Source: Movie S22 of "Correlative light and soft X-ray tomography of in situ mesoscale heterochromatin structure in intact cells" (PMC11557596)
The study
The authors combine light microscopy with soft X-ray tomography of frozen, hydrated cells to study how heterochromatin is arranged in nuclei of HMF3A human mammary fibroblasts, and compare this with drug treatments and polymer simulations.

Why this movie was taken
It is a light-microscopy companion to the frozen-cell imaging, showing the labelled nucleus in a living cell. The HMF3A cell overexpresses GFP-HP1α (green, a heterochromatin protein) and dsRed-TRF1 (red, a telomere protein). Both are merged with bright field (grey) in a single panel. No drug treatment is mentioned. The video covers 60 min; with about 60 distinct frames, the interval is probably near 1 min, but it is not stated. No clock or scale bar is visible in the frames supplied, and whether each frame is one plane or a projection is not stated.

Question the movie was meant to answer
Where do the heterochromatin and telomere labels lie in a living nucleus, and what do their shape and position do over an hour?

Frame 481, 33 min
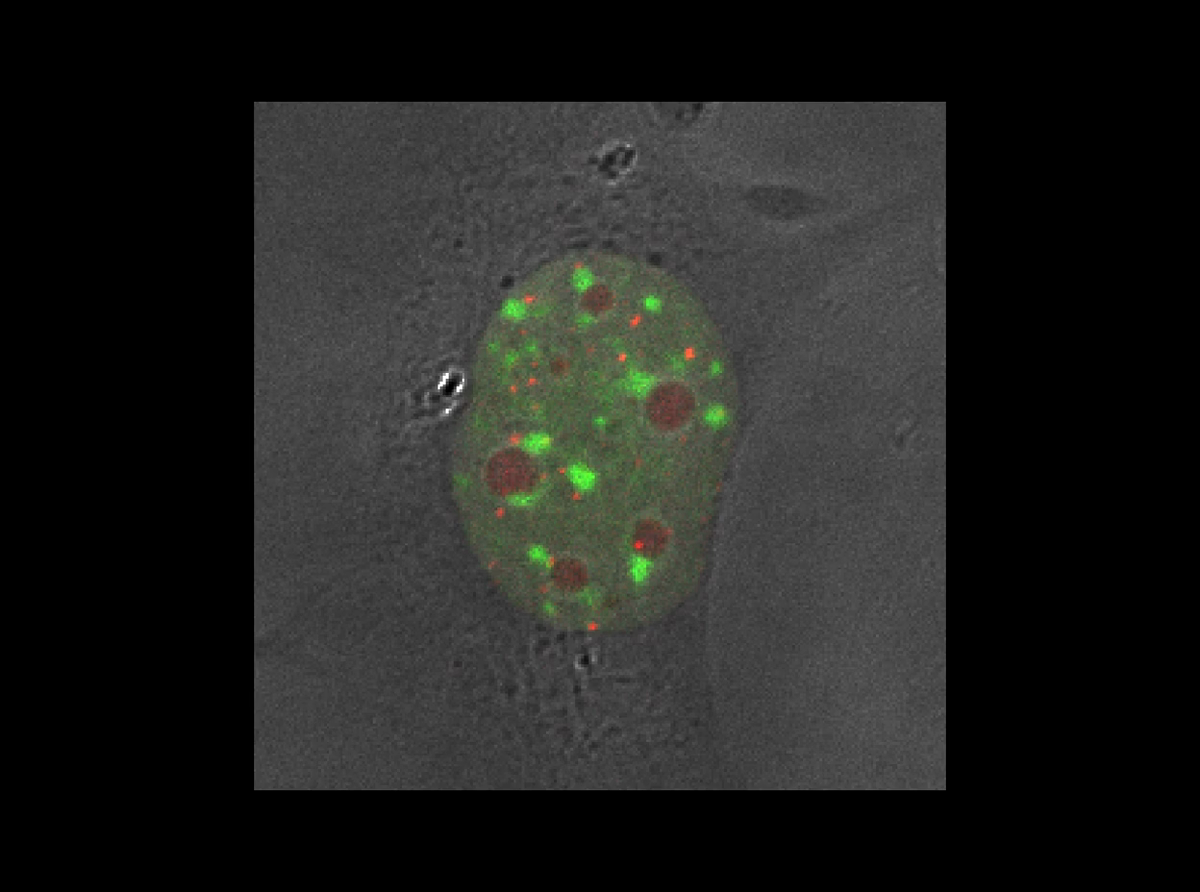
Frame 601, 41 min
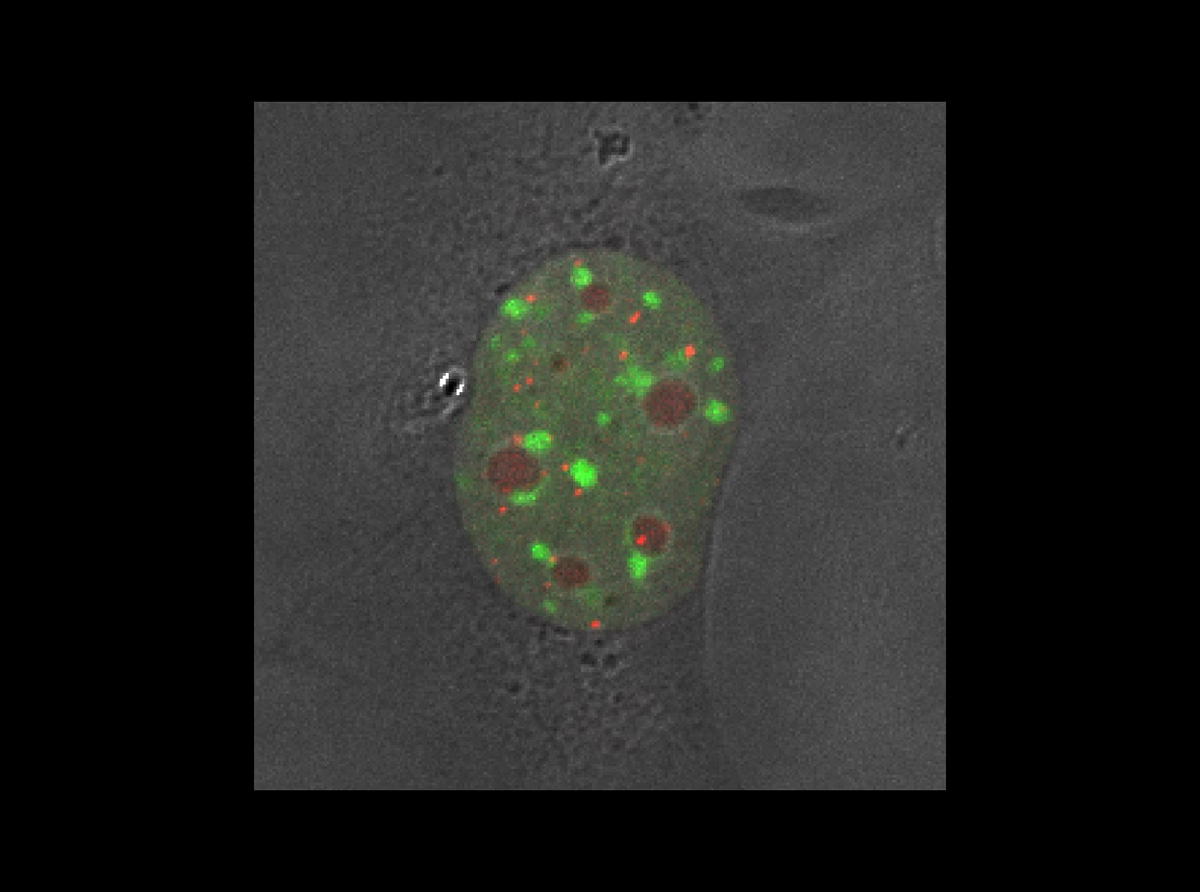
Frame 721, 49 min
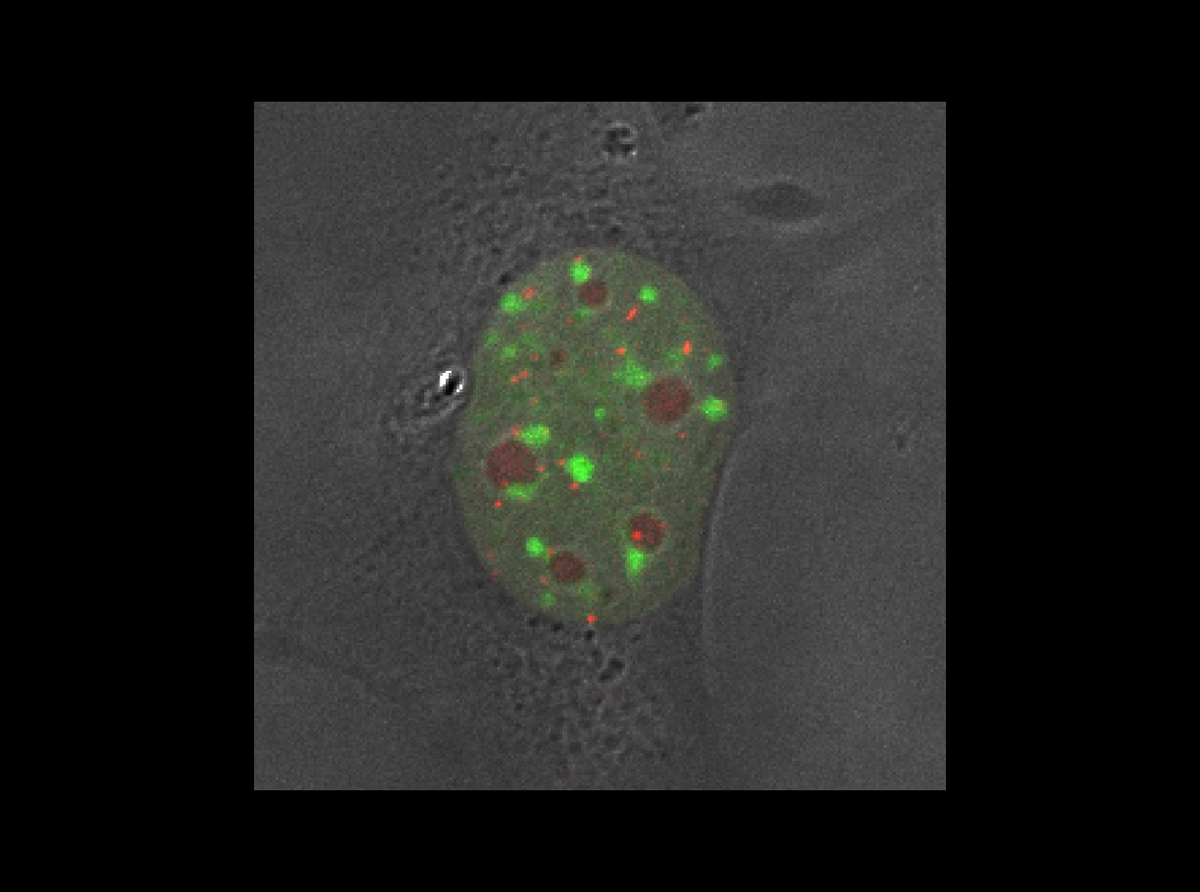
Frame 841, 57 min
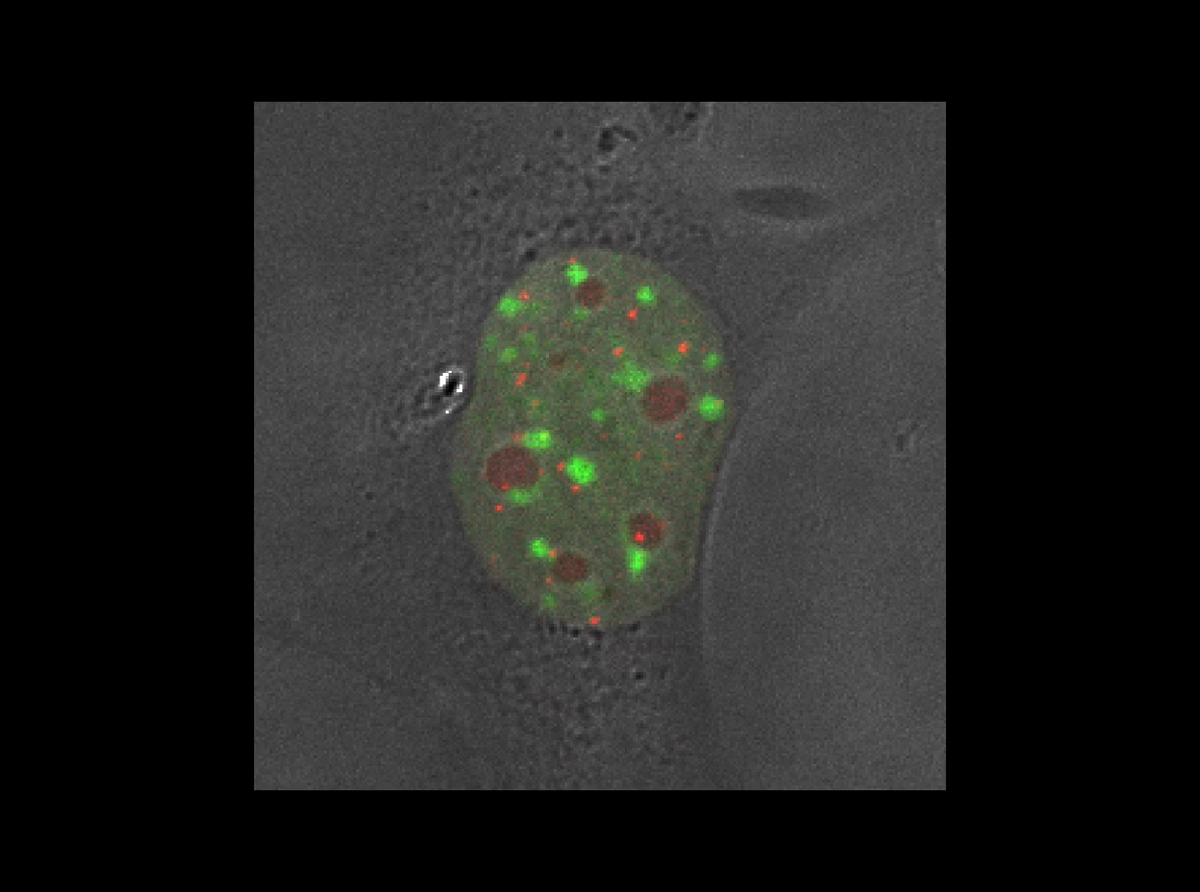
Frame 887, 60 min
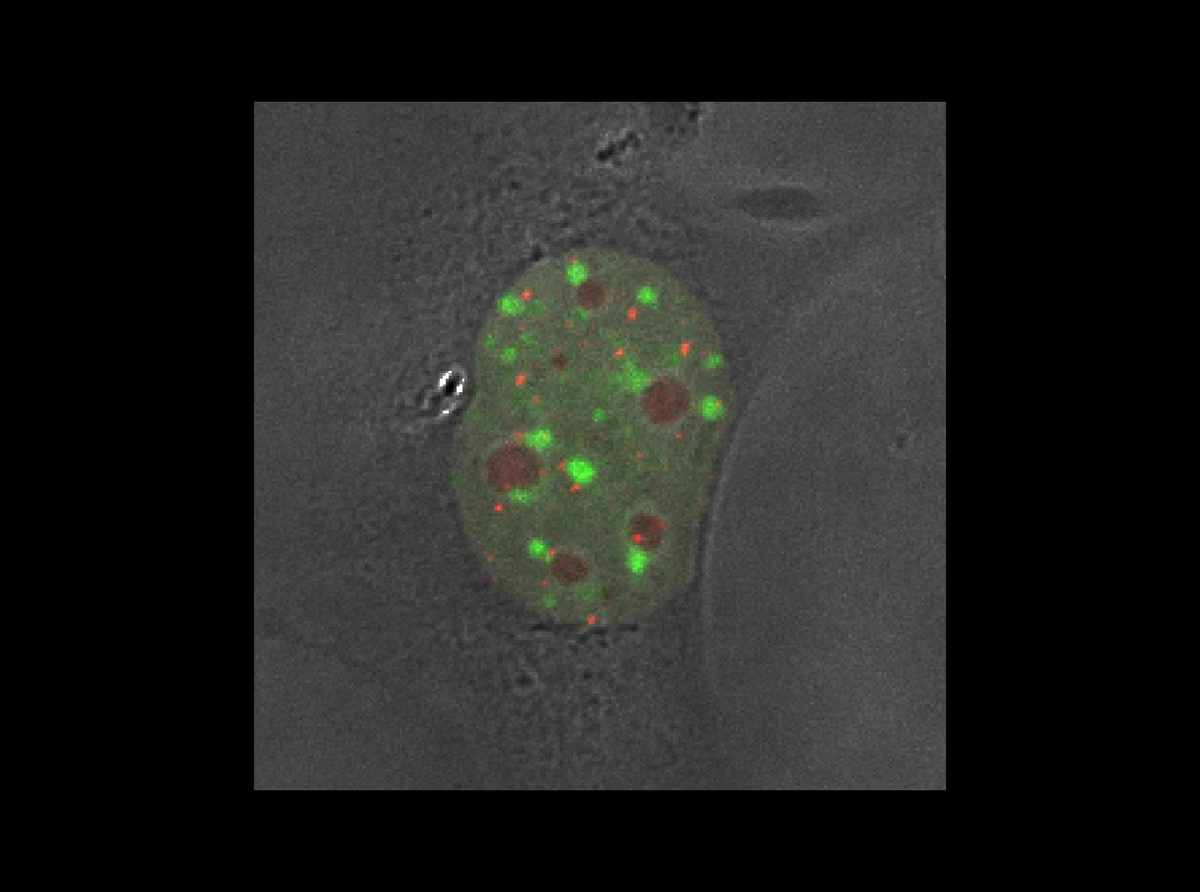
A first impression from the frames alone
Telomere convergence happens next to the forming nuclear indentation and over the same minutes. Seen: the pair closes mainly between about 33 and 53 min, the interval in which the neighbouring envelope flattens and then turns concave beside the fixed refractile body. Of the bright puncta it is the pair closest to that dent, and it shows the largest local telomere motion. Inference: local compression of chromatin under the dent, rather than free telomere diffusion or specific pairing, may have pushed the two ends together. The notes describe both events but do not link them. The coincidence is a single case, and tilt could alter both apparent separation and outline.

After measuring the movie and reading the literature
Telomeres seem to merge but stay apart
In one living nucleus two chromosome ends beside a small dent appear to merge in the flat view, but the matching 3D movie of the same nucleus still shows them one above the other, and the chromatin around them shows no measurable squeezing along the line joining them.

What could not be tested comes first. There is one nucleus, one dent and one pair, no undented control, no force measurement and no stated z step. The cause is therefore inference.

A fibroblast nucleus drifts slowly past a small refractile body. In the lab frame its nearest edge stays put while the interior moves about 9 px left and 8 px up. In the nucleus's own frame the edge is pushed in by about 8 px, or 0.3 um, in two steps. The dent is real and small.

Beside it two TRF1 spots close from about 0.76 to 0.21 um in the flat view, the largest change among 28 nearby telomere pairs. The first reader's observation holds in two dimensions.

The timing match is looser than it looked. The level correlation (-0.96) comes from two trends; short-interval changes give -0.44. At 37-45 min the edge was still, yet B moved 4.7 px toward the dent. At 45-56 min the edge advanced 4.8 px, A 8.0 and neighbours 2.8 on average. Near markers follow the edge (r=0.74), so chromatin is carried inward, and A shares this. But a local fit shows no shortening along the pair axis (20.4 to 20.6 px), with noise large enough to hide a small share. A was also the most mobile of 14 telomeres before the dent.

The decisive test is the companion 3D movie of the same nucleus. A and B are still separate peaks there. Their depth offset grows from about 14 to 21 px while the lateral gap shrinks, so 3D distance goes only from 24.7 to 22.0 px, ranking 8th of 22 telomere pairs. I then checked that the right spot was called B: it fits better than its neighbour X in 15 of 15 late frames, and the movies are synchronous.

Four results go against a clean story. One of 11 reference telomeres misses by 4 px, so X cannot be excluded outright. A blend of B and X would miss by only 1.9 px. A approaches X in the oblique view, 29.5 to 11.2 px, with unknown 3D distance. Half the assumed depth scale would give 21.5 to 12.0 px, a real approach.

Best reading: inward transport by a small dent plus a mobile telomere that ends above or below its neighbour; the A-B merger is one of viewing direction. The text and figures I read do not report it. Obstacle dents and unequal telomere mobility are known. Raw z-stacks and further nuclei would decide.

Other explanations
Local compression alone: FOR, right place, and half the closing falls in the second dent step. AGAINST, B moves toward the dent while the edge is still, A moves about three times the neighbour mean, and the local fit shows no shortening. 10% as sole cause, 45% as contributor; strain noise prevents exclusion.
Free telomere wandering with chance overlap in time: FOR, A's mobility before the dent and B's jump with a still edge. AGAINST, A and its neighbours share the inward step. 35% as sole cause of the pair's motion.
Whole-nucleus tilt or roll: AGAINST, the mapping between movies is stable to 0.01-0.02, and 29 of 31 reference markers change depth by under 5 px (g2 6.8 and g18 16.4 are exceptions; g18 also has a 7 px position error, so it is probably misassigned). 5%.
Telomere pairing or fusion of A with B: AGAINST, separate peaks at the end. Under 5%. Association of A with X: FOR, oblique distance falls 29.5 to 11.2 px; 3D distance untested. 25%.
Spot misassignment in the 3D movie: FOR, one reference telomere errs by 4 px. AGAINST, 15 of 15 frames favour B. 10%.

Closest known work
Nearest: PMC9376816 (opened). Same: moving fibroblast nuclei form local dents around fixed obstacles. Differs: engineered posts and deep dents; no telomere tracking in the passages read. Left as new: only the tracked telomeres and HP1alpha foci beside a 0.3 um dent, in 1 nucleus.
PMC2585561 (opened). Same: GFP-TRF1 telomeres in one nucleus move independently and with wide heterogeneity, more than HP1alpha regions. Differs: seconds scale, cancer cells, no dent in the passages read.
PMC10120019 (opened). Same: intracellular bodies (lipid droplets) dent nuclei. Differs: the measurements read are of nuclear shape and stained chromatin, not tracked loci.
PMC10786458 (not opened; listings). Same: intranuclear displacement and strain maps. Differs: local heating; abstract as listed mentions no dent or telomere.

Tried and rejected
Hull-based dent depth: the dark nucleolus opened the mask, and after a combined-channel mask it was still jumpy; replaced by the registered edge. HP1alpha focus g17 jumped between spots and was dropped. Spline prediction of pair motion: leave-one-out errors too large, not used as proof. Level correlation -0.96: rejected, two trends. Whole-nucleus tilt: not supported. Swapping B for X: disfavoured, 15 of 15 frames.

